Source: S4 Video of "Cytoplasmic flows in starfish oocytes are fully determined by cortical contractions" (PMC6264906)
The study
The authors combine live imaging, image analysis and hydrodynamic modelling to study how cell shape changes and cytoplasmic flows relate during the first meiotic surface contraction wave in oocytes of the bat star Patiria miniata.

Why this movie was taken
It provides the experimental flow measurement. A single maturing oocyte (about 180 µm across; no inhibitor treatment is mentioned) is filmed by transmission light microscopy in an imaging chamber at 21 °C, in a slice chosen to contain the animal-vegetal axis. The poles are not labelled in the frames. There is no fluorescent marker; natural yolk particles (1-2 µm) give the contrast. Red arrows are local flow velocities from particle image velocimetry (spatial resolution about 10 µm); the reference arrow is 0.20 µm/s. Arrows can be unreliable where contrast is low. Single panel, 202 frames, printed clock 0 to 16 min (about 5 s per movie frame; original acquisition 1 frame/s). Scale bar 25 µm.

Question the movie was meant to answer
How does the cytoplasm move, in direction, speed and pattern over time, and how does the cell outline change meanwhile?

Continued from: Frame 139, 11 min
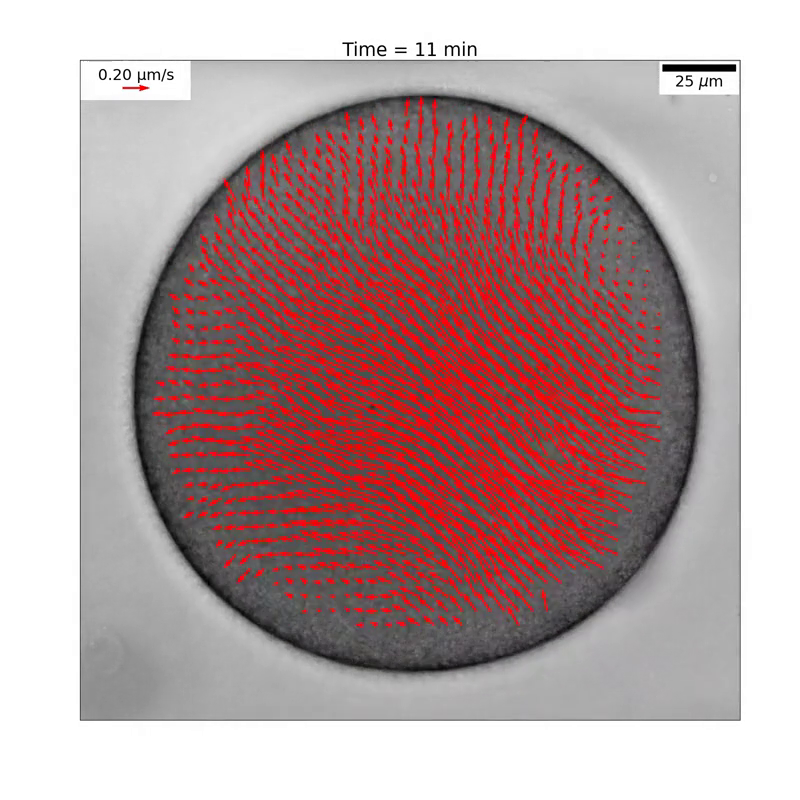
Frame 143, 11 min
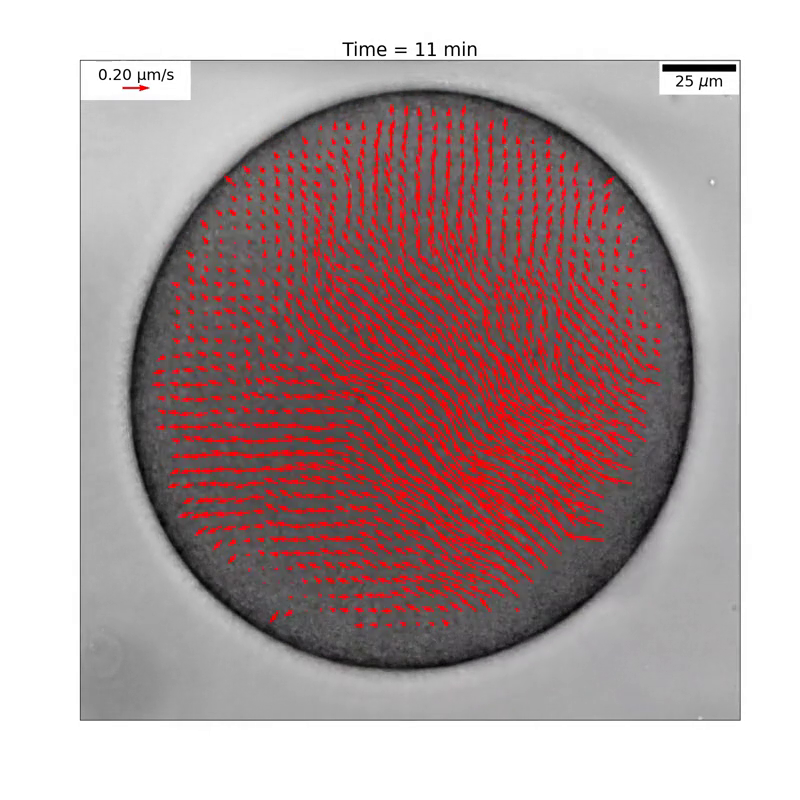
The oocyte has probably passed the peak of its animal-pole phase, with the animal cap still contracting but driving a weakening flow. Over about 20 s, yolk beneath the presumed vegetal cortex slows to below 0.1 µm/s. The slowing begins near that cortex and then spreads toward the cell centre. Yolk in the animal half still drains inward at 0.2-0.3 µm/s, and part of the stream bends toward the two flanks of the vegetal half.

The animal cortex itself retreats by nearly 5 µm, so the sharply curved end it had a minute ago is gone. The cell is now clearly shorter along its axis than across it, by about 8 µm.

The whole cell is still returning at about 0.1 µm/s, so vegetal yolk now moves little relative to its own cortex, and the remaining internal flow is mainly animal-side. With no inertia, this decline should mean that the driving tension difference is falling, probably as the Rho-actomyosin cap shrinks and vegetal cortex stops yielding. No polar-body bulge is visible.

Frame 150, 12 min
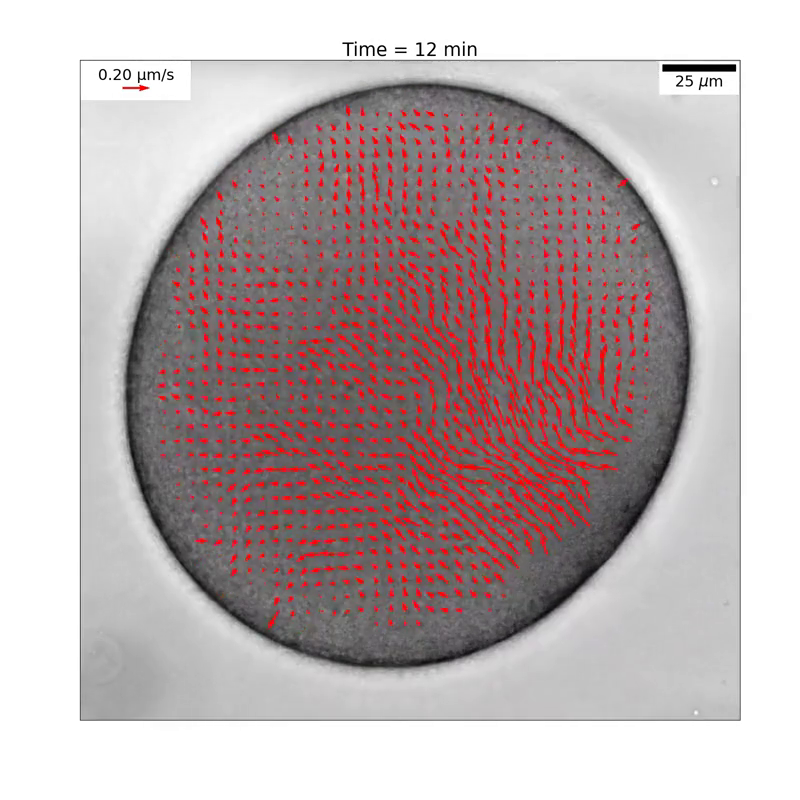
The oocyte's animal cap is probably still under high contractile tension, but the flow it drives is dying away. Over about 35 s the presumed animal cortex retreats by another 6 µm and becomes flatter than it was before the wave. The cell is now about 15 µm shorter along its animal-vegetal axis than across it.

The vegetal-ward stream fades steadily, first beneath the vegetal cortex and then toward the cap. Vegetal and central yolk slows to well below 0.1 µm/s, little faster than the whole cell's return of about 0.05 µm/s, so little of it still moves within the cell. Yolk near the animal cortex still drains inward at about 0.15 µm/s. The flattened shape persists while the flow fades, which fits flow following the rate of deformation: once pressure and cortical tension nearly balance, little drives it.

Vectors in the yolk-poor region bend and shift again, supporting the idea that strong flow had merely overridden local noise or stirring. No polar-body bulge is visible.

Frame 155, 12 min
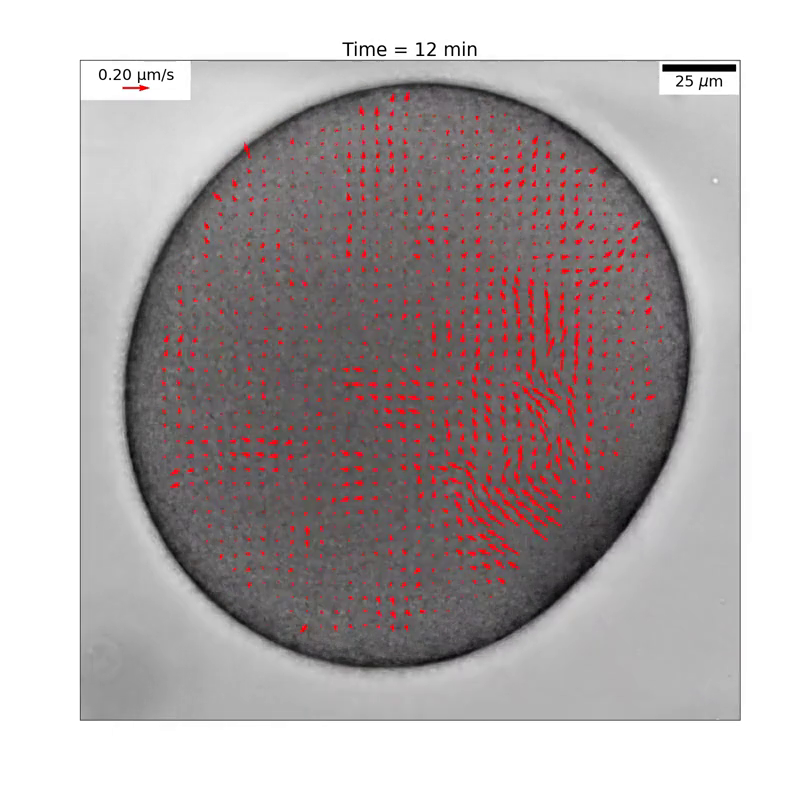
The wave-driven circulation is now largely over, while the oocyte's animal cap stays flattened and has probably flattened a little further. In about 25 s, yolk flow collapses from the vegetal half first, then the centre, until most of the cell moves below about 0.05 µm/s. The vegetal and side outline barely shifts, so whole-cell return has nearly stopped too. With no inertia, yolk stalls once the shape stops changing quickly, even if the cap is still tense.

The animal cortex is now an almost straight face tens of micrometres long, meeting the rounder flank at a distinct shoulder. Lasting actomyosin tension or a stiffened cap could hold this shape; outline alone cannot separate them. Inward yolk motion near the cap falls, then returns in a patch at 0.15-0.2 µm/s. Slight further flattening may drive it, but directions there again change within seconds, as in the quiet phase, so local stirring or measurement noise could contribute. No polar-body bulge is visible.

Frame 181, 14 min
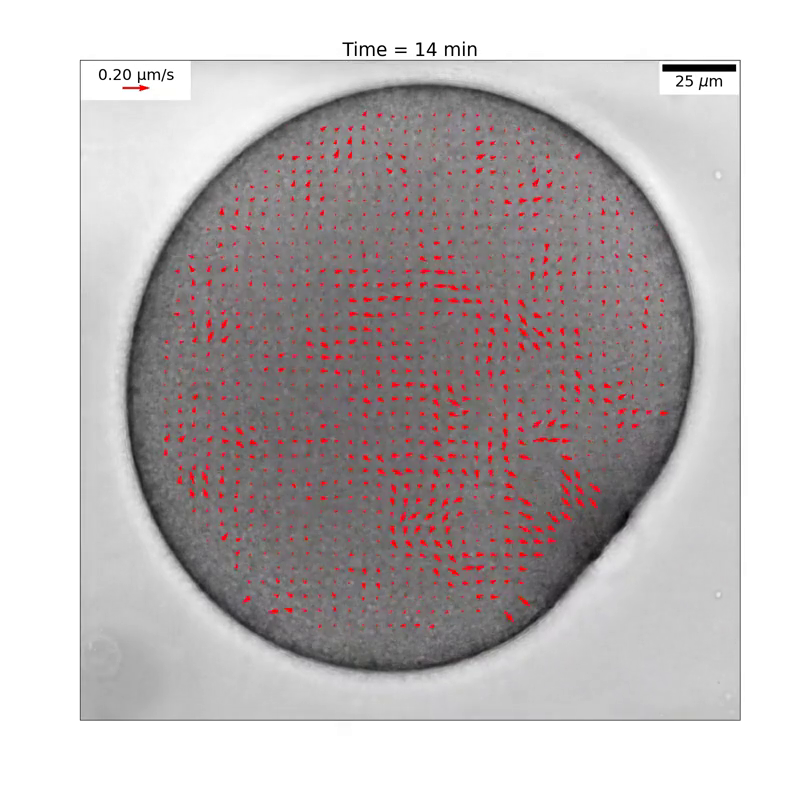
The oocyte has finished its wave-driven circulation, but the animal cortex keeps remodelling and is probably starting to form the first polar body. The last patch of inward flow near the cap disappears within about 25 s, and yolk then moves mostly at or below 0.1 µm/s in patches that keep changing direction. That quick loss favours a final shape adjustment or local stirring over a renewed stream.

The cap flattens a little further until about 13.8 min and then holds, with no real rounding up and with sharp shoulders. Early in the interval, about half a minute after it starts, a small dark irregularity breaks the straight face, and a second joins it about 15 µm away. Just outside and between them a faint, pale dome appears, roughly 15 µm wide, and gains contrast over the next minute. The meiotic spindle is normally anchored at this pole, so this fits a yolk-poor polar body beginning to protrude, although an optical halo over puckered cortex could look similar. It would mark the animal pole directly. In other starfish oocytes this protrusion goes ahead even when the contraction wave is suppressed (PMC5636809), so it need not be squeezed out by the flow. Local yolk vectors remain too variable to show cytoplasm feeding it.

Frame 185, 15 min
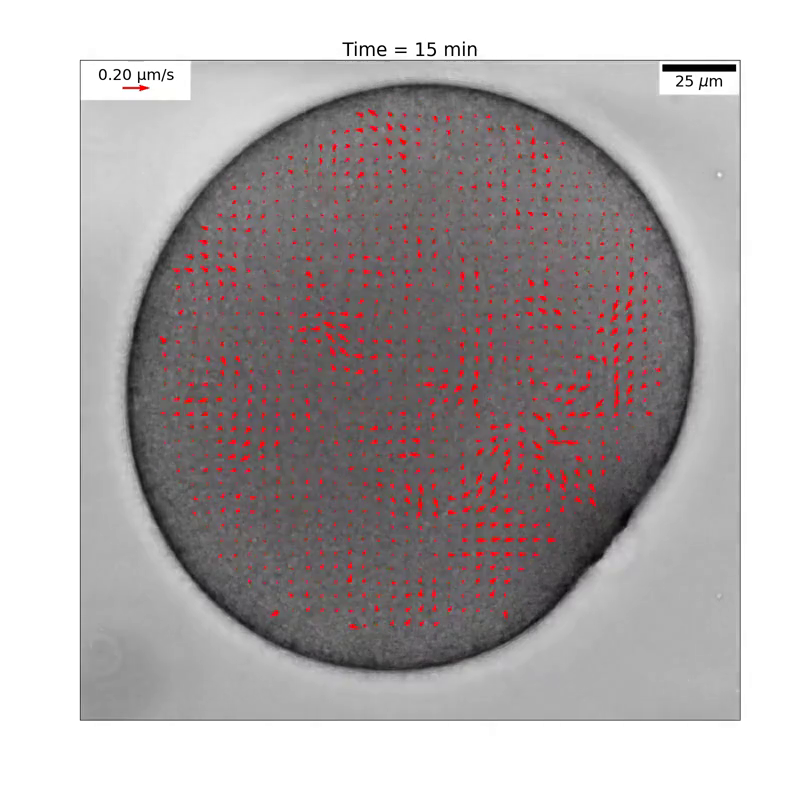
The oocyte stays in its settled, post-wave state, with remodelling confined to the animal cap. Over about 20 s the outline barely moves and the cap remains flat, so any remaining tension there is producing almost no further cell-wide deformation. In a viscous cytoplasm that leaves nothing to drive a stream, and yolk across most of the cell moves at or below about 0.1 µm/s in patches that regroup within seconds.

Both dark irregularities persist, about 15 µm apart, so they are not passing flicker, and the pale dome between them stays in place without clearly growing. This fits an early polar body rising from the flattened face better than puckering alone, but its edge is faint, and part of it may lie outside the focal plane.

Yolk vectors behind the cap repeatedly lean toward it, but the pattern breaks up between frames. Cytoplasm feeding a protrusion is therefore possible, though local stirring or noise explains it equally well.

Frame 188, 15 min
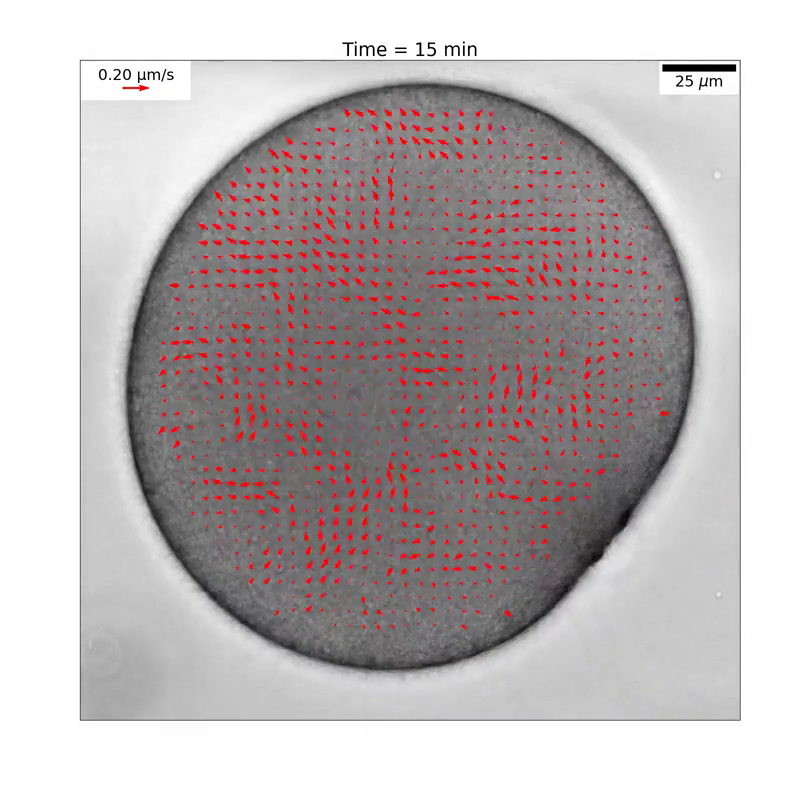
The oocyte stays in its settled post-wave state: the cap is still flat and uneven, and the outline holds to within about half a micrometre over 15 s. With so little deformation, the cortex has little means of driving a new stream.

Yolk motion nevertheless becomes more aligned in the last 5-10 s. Yolk across the whole cell, from the vegetal half to behind the cap, shifts away from the cap at an average of about 0.05 µm/s, with local patches up to 0.1 µm/s. This is probably not a renewed contraction, because the speed is nearly the same everywhere along the axis, the cap does not retreat and no paired inflow zones form on the flanks. The outline creeps the same way, so slow displacement of the whole cell probably explains much of it.

Behind the cap, the earlier lean toward it has gone. That weakens the idea of sustained cytoplasmic feeding of a polar body. The dark irregularities and the pale dome between them persist at the cap, still consistent with early polar-body emergence, but no constriction at its base is resolved.

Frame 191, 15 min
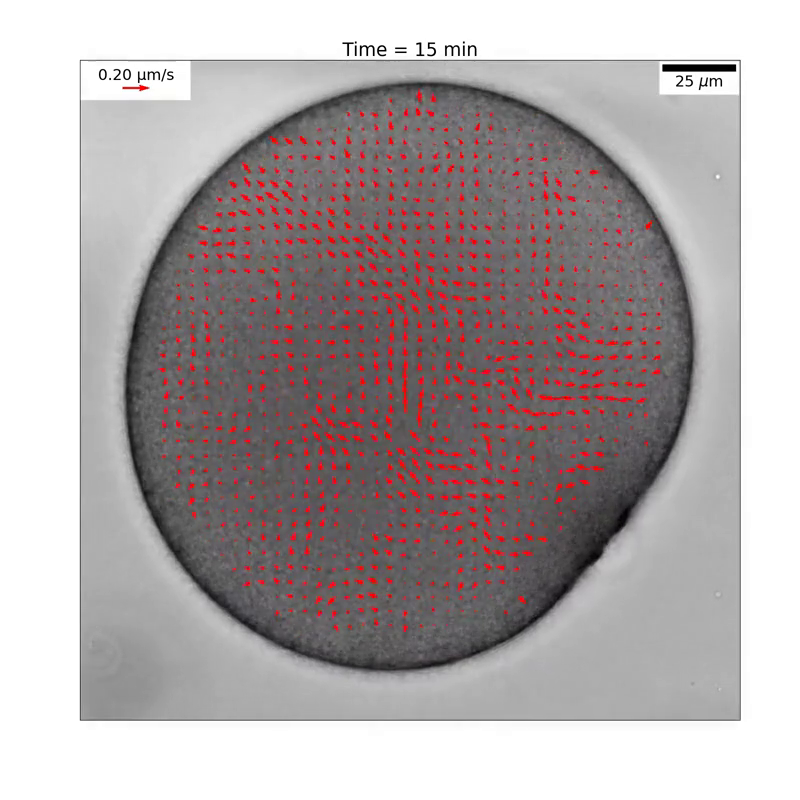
The oocyte remains settled after the wave, with a faint bias in yolk motion away from the flattened cap. This bias now recurs over about 15 s, becoming strongest in the cytoplasm behind the cap and the centre. It averages only about 0.04-0.08 µm/s and the strongest patches last only seconds, so this is not a stream like the wave's.

Specks outside the cell barely move, so the whole field is not shifting. The outline does creep vegetally by about 0.5-1 µm, so slow displacement of the cell carries roughly half or more of this motion; slow final settling of a tense cap could contribute. No paired inflow zones form on the flanks, which argues against a second contraction band.

The cap's dark irregularities and the pale dome between them persist without clear growth. Yolk leaning away from them gives no support to bulk cytoplasm feeding a protrusion, although a small polar body would need little inflow.

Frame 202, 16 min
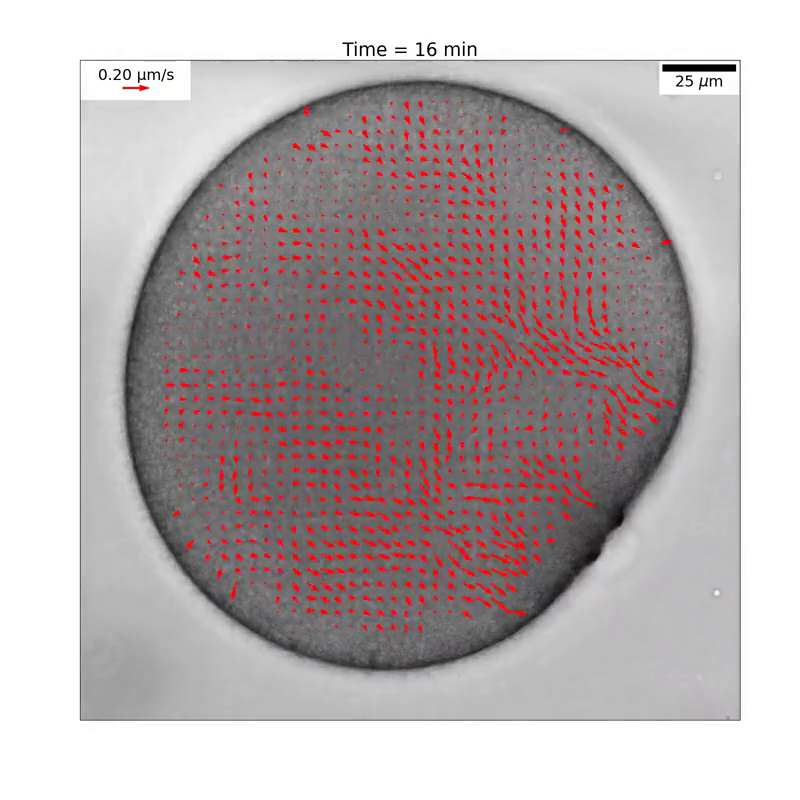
The oocyte remains settled after the wave, while its animal cap is probably extruding the first polar body. The two dark projections about 15 µm apart now stand out more clearly from the flattened face, and the pale dome between them is better defined, about 18 µm wide and 8-9 µm tall. This looks like a small yolk-poor bulge seen between its edges, at the site where the meiotic spindle is normally anchored. A slight focus shift may have made it clearer, and no separated polar body or cleavage furrow is resolved.

The yolk's bias away from the cap breaks up within about 10-20 s. In the last 5-10 s, many vectors instead lean toward the animal side, on average below 0.05 µm/s with patches near 0.1 µm/s. The outline follows a similar course on a small scale: the cell creeps about 1 µm vegetally, then stops or slips back slightly. This reversal argues against slow final settling, and without new flattening or paired inflow zones a second wave is unlikely. Small movement of the cell, focus change or local stirring could explain the vectors; feeding of a polar body remains unproven.

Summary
The oocyte is a viscous, yolk-filled cell that probably moves its cytoplasm by contracting its actomyosin cortex. In other starfish work, falling Cdk1 activity releases a Rho-driven contraction band from the vegetal to the animal pole (PMC5636809); neither is visible here. Until nearly 6 min the cell stays nearly round, with weak, disordered yolk motion; then the presumed vegetal cortex begins to creep inward. After 7 min yolk streams toward the animal side, reaching about 0.25 µm/s by 8 min. Inflow zones then move along both flanks at roughly 1 µm/s, crossing the equator just after 9 min, where the waist narrows and the cell lengthens. The stream reverses before 10 min, and at 11 min the zones merge at the animal pole, where vegetal-ward transport reaches about 0.45 µm/s, roughly a third of it whole-cell return. During 12 min the animal cap flattens and the circulation collapses. The cap stays flat to 16 min, and from about 13.5 min a pale dome between two dark projections probably marks first polar body emergence.

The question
The movie answers this clearly for the main pattern: two opposite, axis-aligned streams with a brief stall between them. The 8 min frame shows the animal-ward stream, the 11 min frame the faster vegetal-ward one, and the start and the end of 12 min the near-still states before and after. A particle near the centre is carried about 26 µm animal-ward, then about 34 µm back. The outline changes in order: shortened along the axis by about 4 µm (8 min), lengthened with the waist about 7 µm narrower than at rest (10 min), sharply curved at the animal end (11 min), then flattened there and about 12 µm shorter than at rest (12 min). The whole cell moves too, but the core outruns it and the flanks lag, so there is true circulation within it. Poles are inferred from wave direction and late cap changes. Flow timed with deformation supports cortical driving but does not prove it; in the same study's blebbistatin movie the flow is much weaker, which favours myosin.

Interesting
1. The animal cap stays flat for over 3 min after flow stops. Sustained tension or a stiffened cortex could hold it, and the emerging polar body sits on this face. The persistence is certain, the cause is not. Laser cuts, local aspiration and myosin inhibition after the wave could separate them.

2. The whole oocyte shifts about 10 µm toward the animal side, then back past its start. Wave-driven traction on the chamber or surrounding fluid could move it, and cap flattening explains much of the late shift. I am confident of the displacement, because specks outside barely follow it, but not of the cause. Tracking beads outside the cell and varying confinement or adhesion would test this.

3. Yolk-poor cytoplasm on the animal side looks restless before the wave and again as flow fades. Its image pattern also changes faster between frames than elsewhere. It could reflect spindle-linked motors or mixing of former nuclear contents, but sparse texture could make the vectors noisy. Confidence is low. Injected fluorescent beads, tubulin imaging and microtubule depolymerisation, with fixed-cell controls for noise, would distinguish these.

